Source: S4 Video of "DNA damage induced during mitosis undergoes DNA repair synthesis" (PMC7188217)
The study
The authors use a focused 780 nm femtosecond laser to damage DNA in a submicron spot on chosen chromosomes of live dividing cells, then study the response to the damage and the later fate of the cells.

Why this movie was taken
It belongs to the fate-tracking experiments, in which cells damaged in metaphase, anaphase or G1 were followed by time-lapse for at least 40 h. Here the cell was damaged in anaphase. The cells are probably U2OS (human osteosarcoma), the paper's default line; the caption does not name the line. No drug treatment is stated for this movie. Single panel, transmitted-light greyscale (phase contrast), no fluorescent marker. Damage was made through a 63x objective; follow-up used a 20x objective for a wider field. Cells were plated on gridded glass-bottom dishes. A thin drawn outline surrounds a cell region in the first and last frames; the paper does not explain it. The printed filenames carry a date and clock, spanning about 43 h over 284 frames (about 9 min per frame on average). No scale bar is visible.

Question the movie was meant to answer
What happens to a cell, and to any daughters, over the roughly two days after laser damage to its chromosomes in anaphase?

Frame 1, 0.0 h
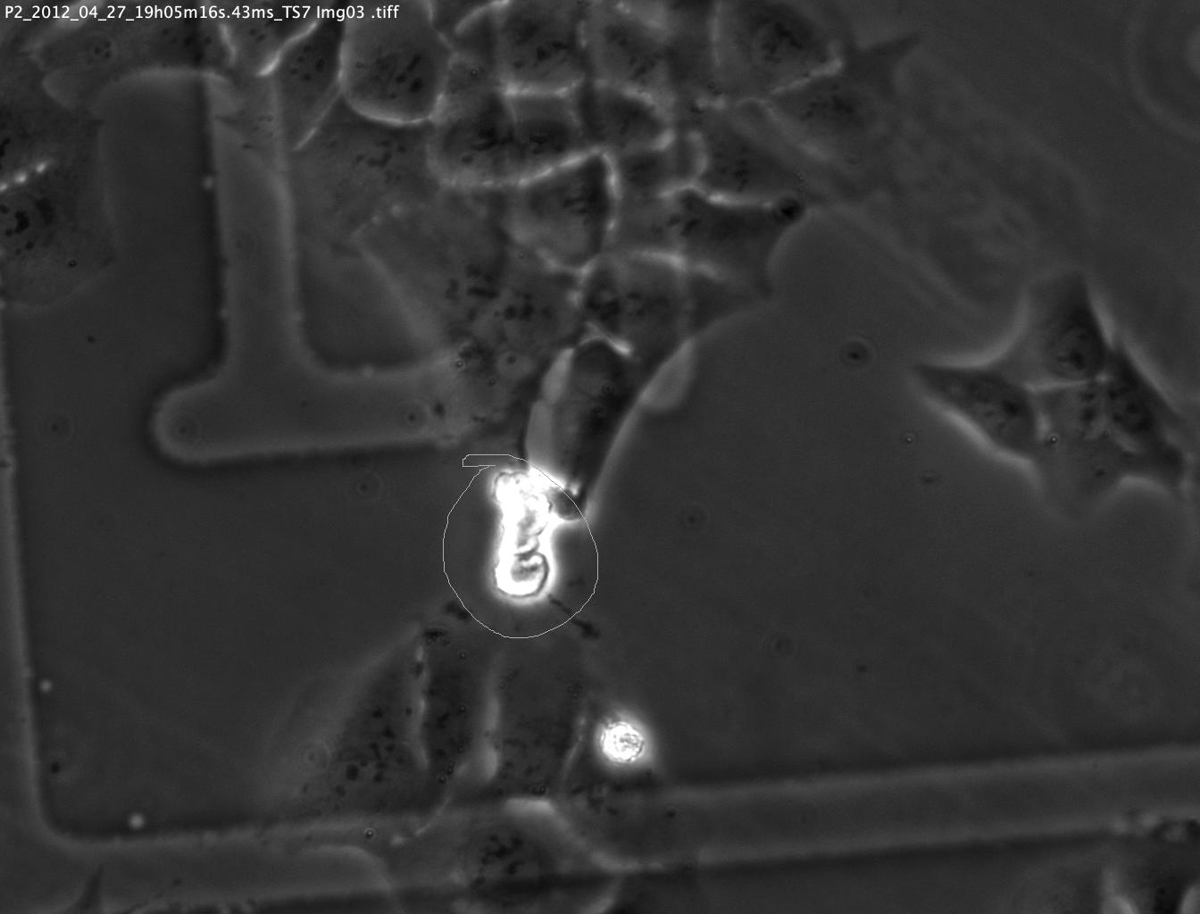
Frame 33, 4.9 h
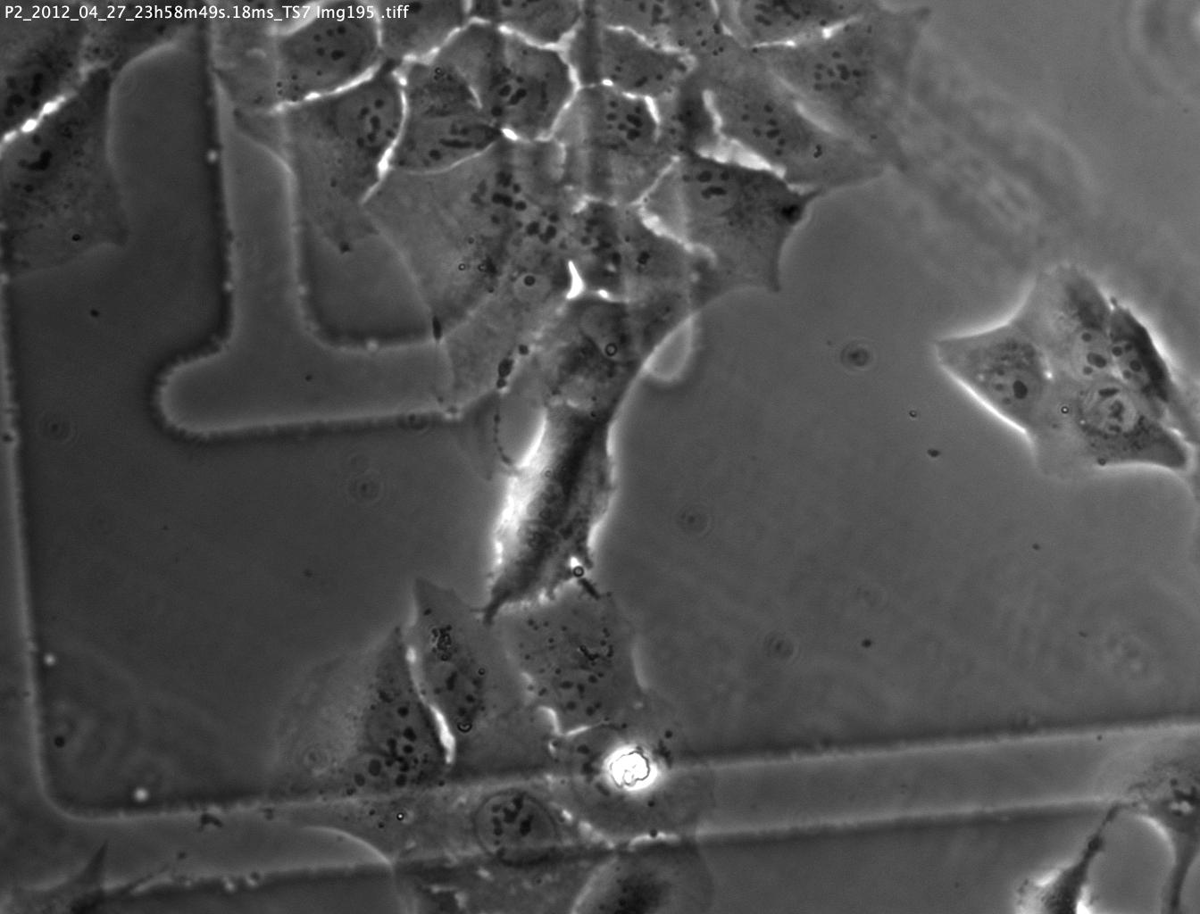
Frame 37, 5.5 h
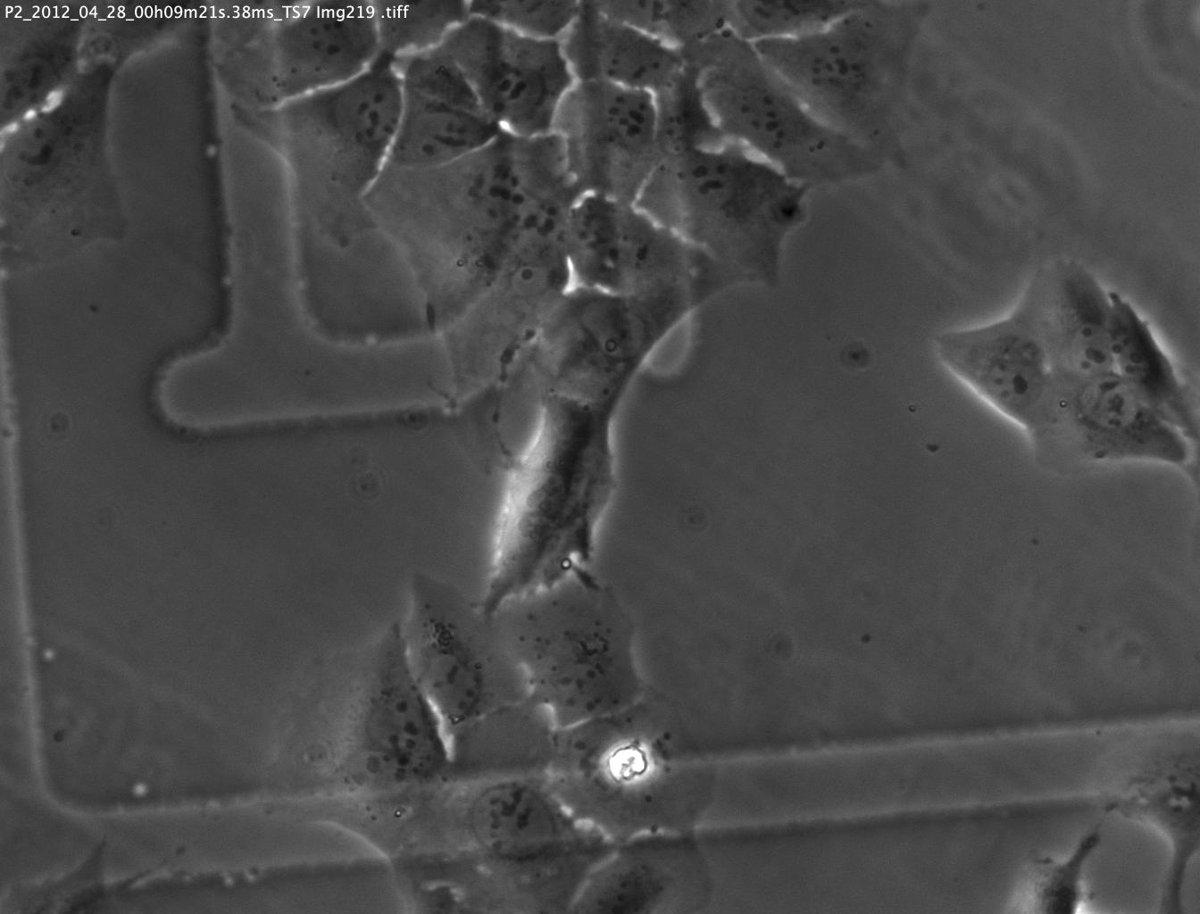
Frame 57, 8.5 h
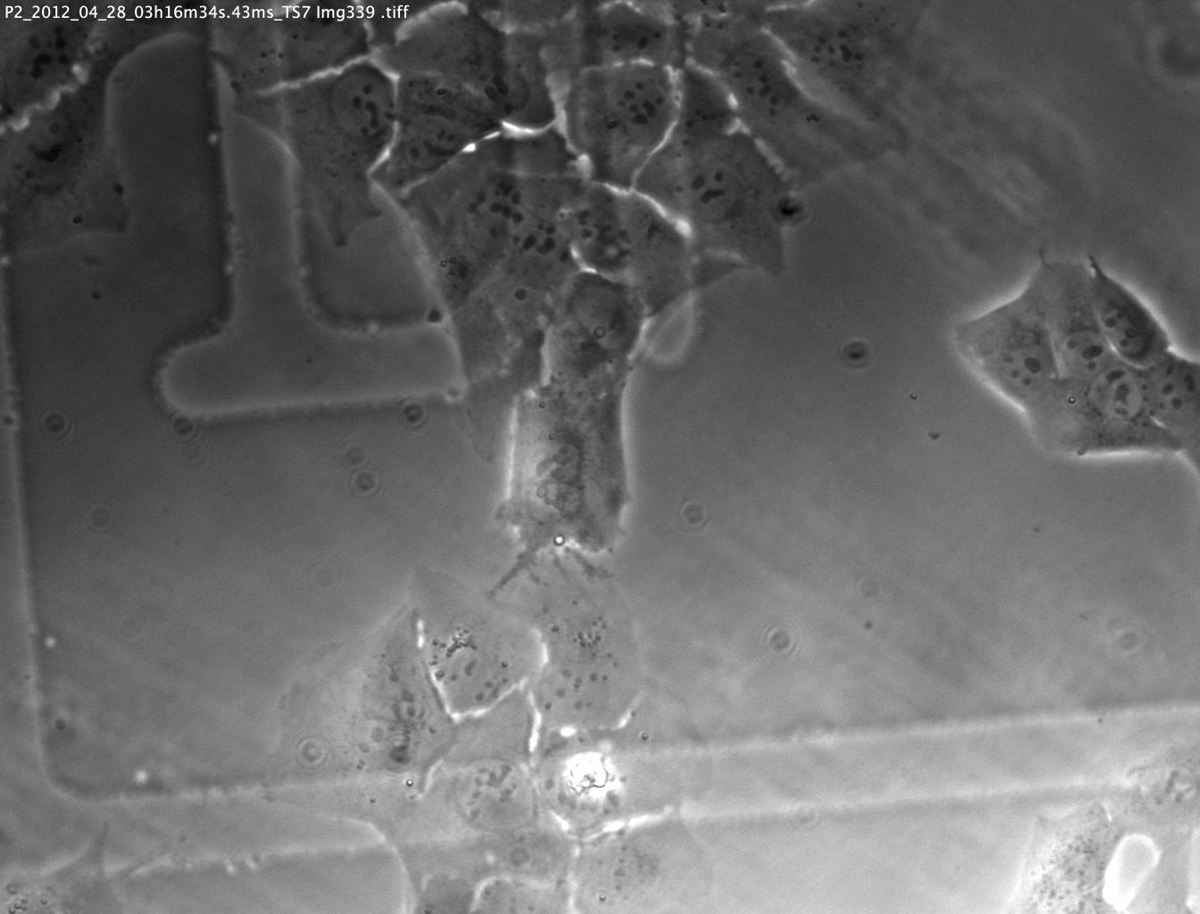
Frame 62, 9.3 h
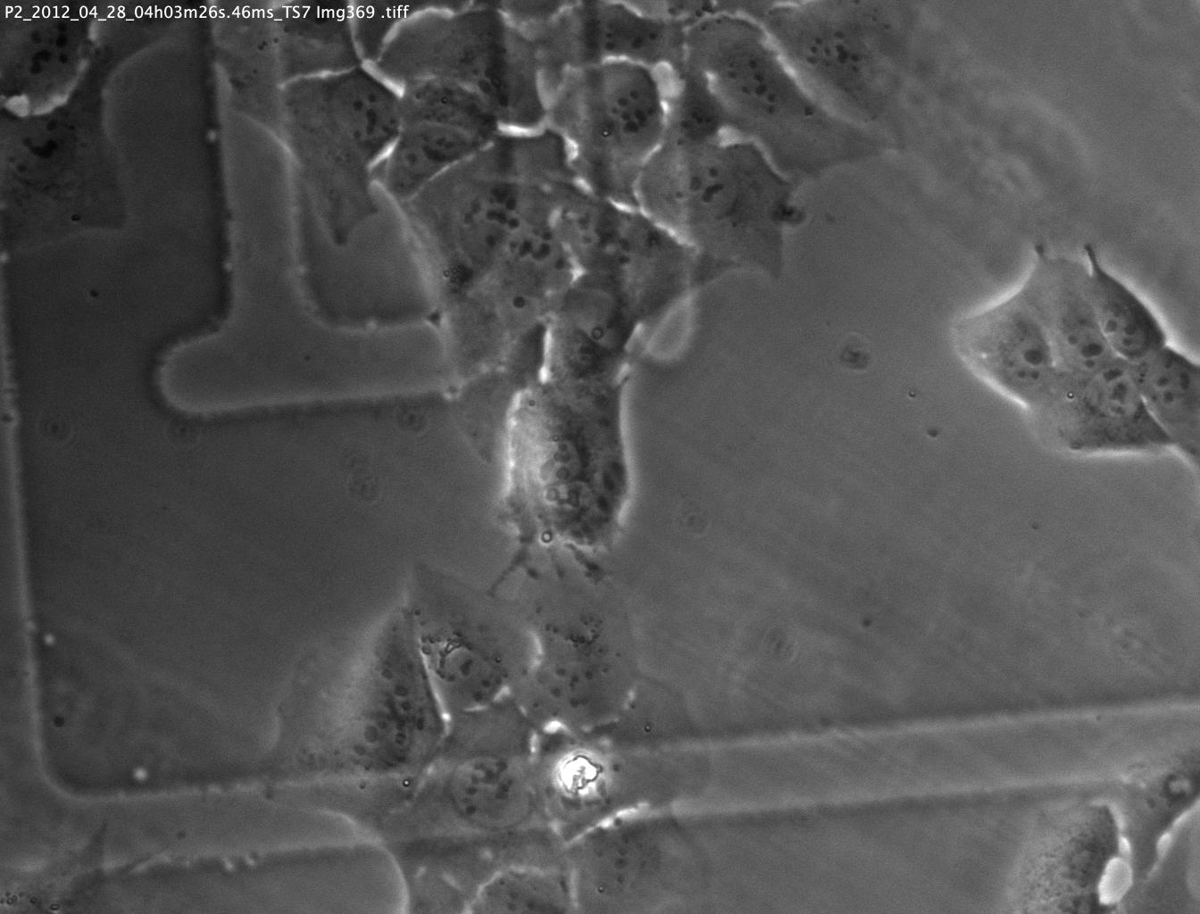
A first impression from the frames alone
An untargeted neighbour also shows no visible division for 43 h. Frames: in every sampled view this very flat cell keeps its place and its cluster of dark bodies. It stays flat at 14.8 h, when an adjacent cell is round, and never rounds itself in the sheets. The notes use dividing neighbours as the comparison that makes arrest in the target plausible, and this cell is a counterexample. Inference: it may be senescent-like, polyploid or slowly cycling. If such cells are common in the culture, a 43 h interphase is weaker evidence of a damage response.

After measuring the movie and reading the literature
An untouched flat cell never divides in 43 hours
One large flat cell that was apparently not hit by the laser stayed flat and undivided for all 43 hours while two neighbouring cells divided, so failing to divide in such a movie is not by itself proof of laser damage.

Why this cell did not divide, and whether it had truly left the cycle, cannot be tested here: there is no marker, no birth time and no irradiation record. What can be checked holds. One large, thinly spread cell at the lower left, recognised by a branching cluster of dark bodies, stays spread from the first frame to the last. Its bright halo was measured in all 284 frames. The only sustained rise, frames 98-104, belongs to an adjacent cell that retracts, rounds, cleaves at 102-103 and respreads partly over its edge. A second neighbour cleaves at frame 116. The method therefore detects a division at this spot, and the flat cell has none.

Of eight untargeted cells that could be followed by hand, four clearly do not divide (this one and three in the right-hand island), one probably does not, two divide and one collapses. The set favours quiet, isolated cells and gives no culture-wide rate; the island cells were checked every 37 minutes, not every frame. Other cells divide up to about frame 250, so the culture had not stopped.

The likeliest explanation is ordinary: a slow, quiescent, senescent or polyploid bystander. Undividing cells among cycling ones are well documented in untreated human cultures. That it was not irradiated is inferred from the outlines, which mark only the target.

For the paper, the caution has some force. Its undamaged interval, 37 +/- 5 h (29-43 h, n = 11), comes from cells followed until they divided, so non-dividers are excluded by design. Three facts weaken it. The targets had proven themselves cycling, while this cell's history is unknown. The matched control, undamaged sisters of G1-damaged cells, divided 9 of 9; by my calculation a background up to about 28% remains possible. And this movie's target is classed as furrow regression in Fig 10D, not as a senescent daughter.

No other movie gives a secure repeat: one possible granular edge cell in S3 Video, and two movies not testable. Measurements that do not help the case: pattern matching fails at stage jumps, defocus and overlap, and late focus is poor.

Conclusion: a real bystander, not mentioned in the passages and figures read, and one more example of something known. Its use is as a reminder that such experiments need the fraction of undamaged cells that never divide. Tracking all undamaged daughters from observed birth in the authors' deposited data would settle it.

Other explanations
1) Very long cycle, divides after the movie: about 12%. For: controls reach 43 h. Against: needs birth just before frame 1; already spread.
2) Culture or imaging stress (light, heat, crowding) as main cause: about 8%. For: 4 clear non-dividers of 8 tracked, one collapse. Against: divisions continue to about frame 250. Not testable without unimaged controls.
3) Missed division or identity swap: about 2%. For: a neighbour divides against its edge and pattern matching fails there. Against: frame-by-frame viewing and the halo trace.
4) Cell also irradiated, or daughter of an earlier target: about 3%; no record excludes it.
5) Drug arrest: Methods state experiments were done in 40 ng/mL nocodazole. It would give round mitotic cells, and two neighbours complete cleavage, so rejected for this cell.

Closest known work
Nearest opened: PMC6433297 (Min & Spencer 2019; passages), spontaneously slow-cycling subpopulations in unperturbed human cells, CDK2-low/p21-high. Same: undividing cells among cycling ones without treatment. Differs: MCF10A, sensors, reversible state.
PMC5364389 (Barr 2017; passages): endogenous S-phase damage gives p21-dependent G1 arrest in undamaged RPE1 cells. Differs: known mother history and molecular readout.
PMC10380821 (2023 review; passages): tumour-derived lines typically contain giant polyploid, sometimes senescent cells. Same: flat, non-dividing form. Differs: general review.
Abstract only: PMC5923373, PMC8703172.
Left as new: only this instance, in this movie's field, and its bearing on the paper's controls.

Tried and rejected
Identity swap with the cell dividing at frames 96-103: rejected frame by frame. Pattern correlation between frames: fails at stage jumps, defocus and overlap, not used as proof. Halo scores for the neighbouring regions and the right island were confounded by bright borders and focus. First registration script gave no output and was redone. Counting every cell was not attempted because the crowded top cannot be tracked. Dark bodies were not assigned to nucleoli or vesicles, as no reliable nuclear outline was seen, so polyploidy could not be tested.

